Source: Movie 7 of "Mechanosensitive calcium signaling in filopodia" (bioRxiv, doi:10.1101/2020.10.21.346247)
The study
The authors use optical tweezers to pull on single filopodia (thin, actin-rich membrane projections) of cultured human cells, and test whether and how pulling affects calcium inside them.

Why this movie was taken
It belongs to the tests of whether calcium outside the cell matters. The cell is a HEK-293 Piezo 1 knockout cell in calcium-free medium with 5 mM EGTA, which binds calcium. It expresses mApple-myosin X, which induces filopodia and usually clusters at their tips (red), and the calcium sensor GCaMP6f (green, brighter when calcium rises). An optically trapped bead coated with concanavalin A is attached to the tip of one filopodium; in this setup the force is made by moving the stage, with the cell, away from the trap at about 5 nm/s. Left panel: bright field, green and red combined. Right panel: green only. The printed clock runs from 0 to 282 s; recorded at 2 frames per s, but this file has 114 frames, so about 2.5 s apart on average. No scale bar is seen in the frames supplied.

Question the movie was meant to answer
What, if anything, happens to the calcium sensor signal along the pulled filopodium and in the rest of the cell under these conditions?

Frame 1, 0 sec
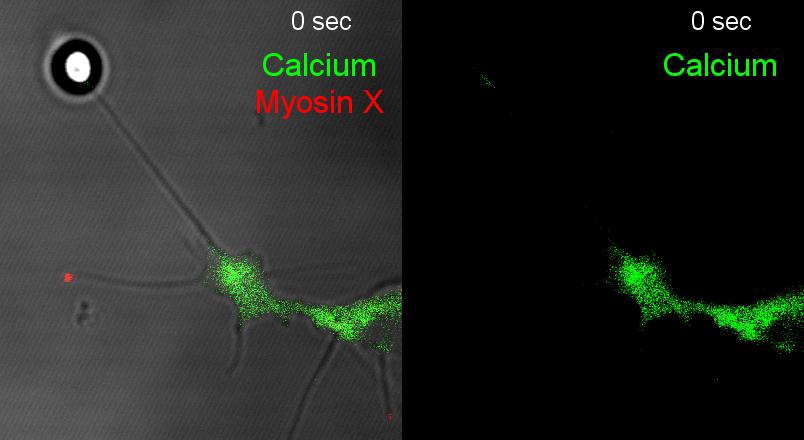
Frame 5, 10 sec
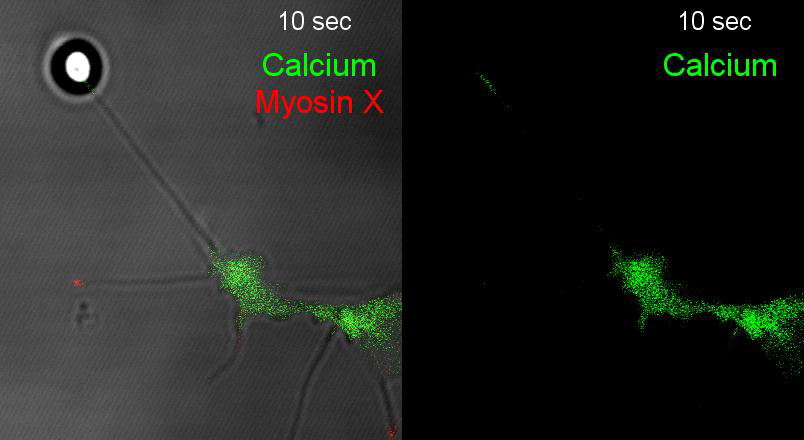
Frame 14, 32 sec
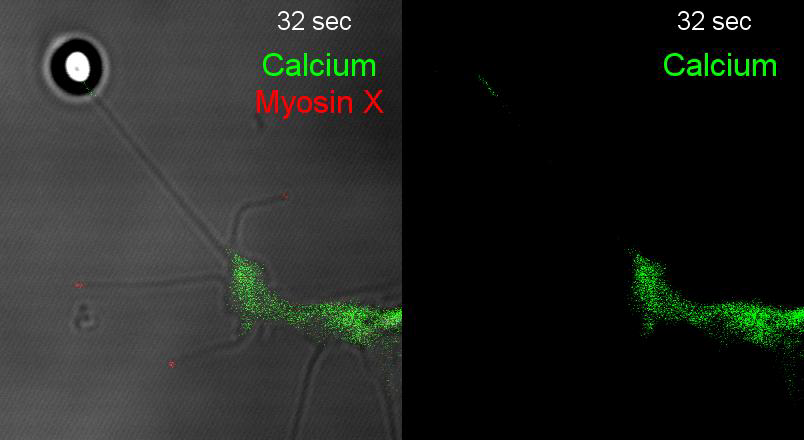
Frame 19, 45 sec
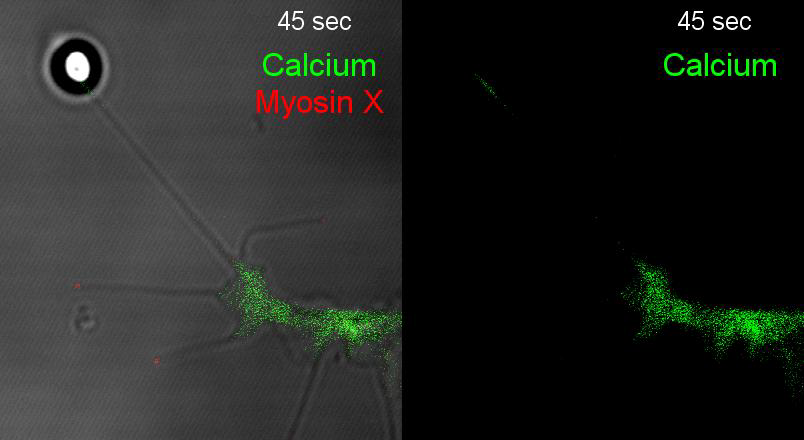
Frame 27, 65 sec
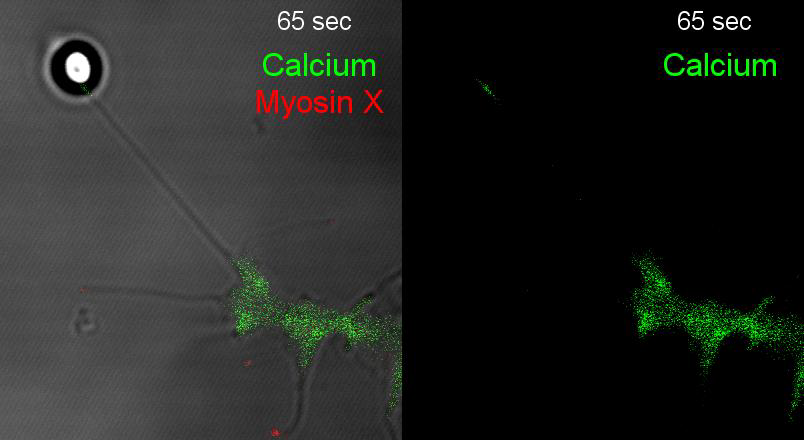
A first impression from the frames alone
The sensor line by the bead seems to travel with the stage, not the bead, and slides out from under it. Seen in frames (judged by eye on the contact sheets): the line starts inside the bead's image and ends at or beyond its lower rim. Its shift over the movie is close to that of the surface debris and about twice that of the bead. It appears to start moving before the bead follows at about 55 s, and stops when the debris stops. The shaft also meets the bead nearer its lower edge late in the movie. The notes treated the line as fixed beside the bead. Inference: if the line marks material near the filopodium tip, the shaft itself was hardly stretched. Part of the stage travel was then taken up by the bead rotating, the attachment sliding on the concanavalin A surface, or a thin new tether drawn at the bead. This also explains the 55 s delay before the bead moved. The early growth of the line may be the tip emerging from the bead's shadow, not a calcium change. It weakens this movie as a test of strain, though tension still rose as the bead was displaced.

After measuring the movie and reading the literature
Pulled filopodium tip rides the stage, not bead
In this one recording the glowing tip of a cell's thin projection moved with the microscope stage and slid about half a micrometre relative to the trapped bead, so stage travel minus bead travel would overstate how far its outer end was stretched; why it slid is untested.

The cause of this slip cannot be tested here: nothing reads bead rotation, and no label would show a tether. What can be measured is the motion, in one calcium-free movie.

When a filopodium is pulled by moving the cell away from a trapped bead, its tip should stay with the bead while the shaft lengthens. In Movie 7 the sensor line at the tip moved 25.7 px, the debris on the glass 25.6 px, the bead 12-13 px. Over the last 20 frames the line differs from the stage by 0.2 px and from the bead by 13 px, and synthetic lines moved with either were recovered. For the first 55 s the bead stood still while stage and line moved. The first reader's observation is confirmed, with a correction: the line also lengthens by half, outruns the stage early and lags it slightly later. Bead shadow does not explain it.

The upper end of the line lagged the stage by about 0.15-0.2 um along the shaft, against about 0.53 um for stage minus bead. Stretch of the outer end was therefore small; whole-shaft strain is unreadable, because the root moved.

The bead was displaced 41.5 degrees away from the shaft axis, and the shaft near the bead stayed within 1-2 px in the stage frame. Inference: the glass held the tip region. Against this, the middle of the shaft shifted up to 11 px, and Movie 9 shows off-axis bead motion (27 degrees) without the tip following the surface. Off-axis motion of 27-44 degrees occurs in 4 of 6 movies, 13 degrees or less in 2. Unequal trap stiffness was not tested.

The tip moved out from the bead in 4 of 5 other movies, often from a faint start. It followed the surface in Movie 10 and, weakly, in Movie 11, but followed the bead in Movie 9.

A bead turning until its attachment faces the pull would explain the delay and why tips end near the rim. Against it, the shaft's distance from the bead centre grew. Sliding, a tether, or bead contact with the glass remain open.

Fig. 3F already plots the band's travel; the text read does not discuss it; Fig. 5 gives only intensity. The group's earlier paper, opened, defines length change as stage minus bead displacement. The absence of a shaft calcium signal is untouched. The bead was displaced, so force acted; how much reached the shaft is unknown.

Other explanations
1. Tip sliding on concanavalin A, or a short bare tether (about 30%). For: steady growth of the gap. Against: no tether seen; the line's upper end stays under the bead. Needs membrane label; not excluded.
2. Bead dragged or rolling on the coverslip (about 20%). For: bead moves along the stage axis in Movie 7 and off the shaft axis in 4 of 6 movies; glass coated at 10 ug/ml fibronectin, while the earlier paper used 1 ug/ml to stop beads sticking. Against: no direct view of contact. May combine with rotation.
3. Stretch of the filopodium by the full stage minus bead difference (about 0.53 um) (about 5%). Against: upper end lags stage by 2.7-4 px, about 0.15-0.2 um along the shaft. A stretch or tip growth of that size is possible; whole-shaft strain is unreadable because the root moved.
4. Bead shadow or growth without motion (about 5%). Against: both line ends travel and no step at the rim. For a partial role: total green rises from 5300 to about 8000-9000, so focus, sensor entry or calcium may change the line early.

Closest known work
Nearest opened: PMC6689027 (Alieva 2019, passages read), the setup paper the preprint cites. Same: trapped 2.19 um bead on a myosin X filopodium tip, stage moved; length change defined as stage minus bead displacement, so slip or bead turn would count as growth. Different: fibronectin beads, HeLa-JW, myosin X and actin reported to remain at the tip. Left as new: a measured tip-to-bead slip of about 0.55 um in one calcium-free pull. Abstracts only, not opened: PMC7612066 (trapped isotropic spheres remain free to spin; no cells); PMC8960877 (filopodia twist and coil); PMC5146291 (L-type channels in filopodia).

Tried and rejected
A second surface mark in Movie 7 failed to track; first per-frame debris tracking was poor and replaced by bins. Red at the pulled tip is only blocky chroma. No trackable bright-field mark along the shaft; bead halo ambiguous for rotation. Movie 9's second mark and several automatic marks drifted; its remaining mark has low minimum correlation (0.47) but a smooth trace; one Movie 10 mark jumps in two bins; Movie 11 marks are neighbouring filopodia and jump. Dropped claims: that the whole shaft is held by the glass; that off-axis bead motion proves glass-held tips; any link to calcium onset. No direct report of this slip found in searches.

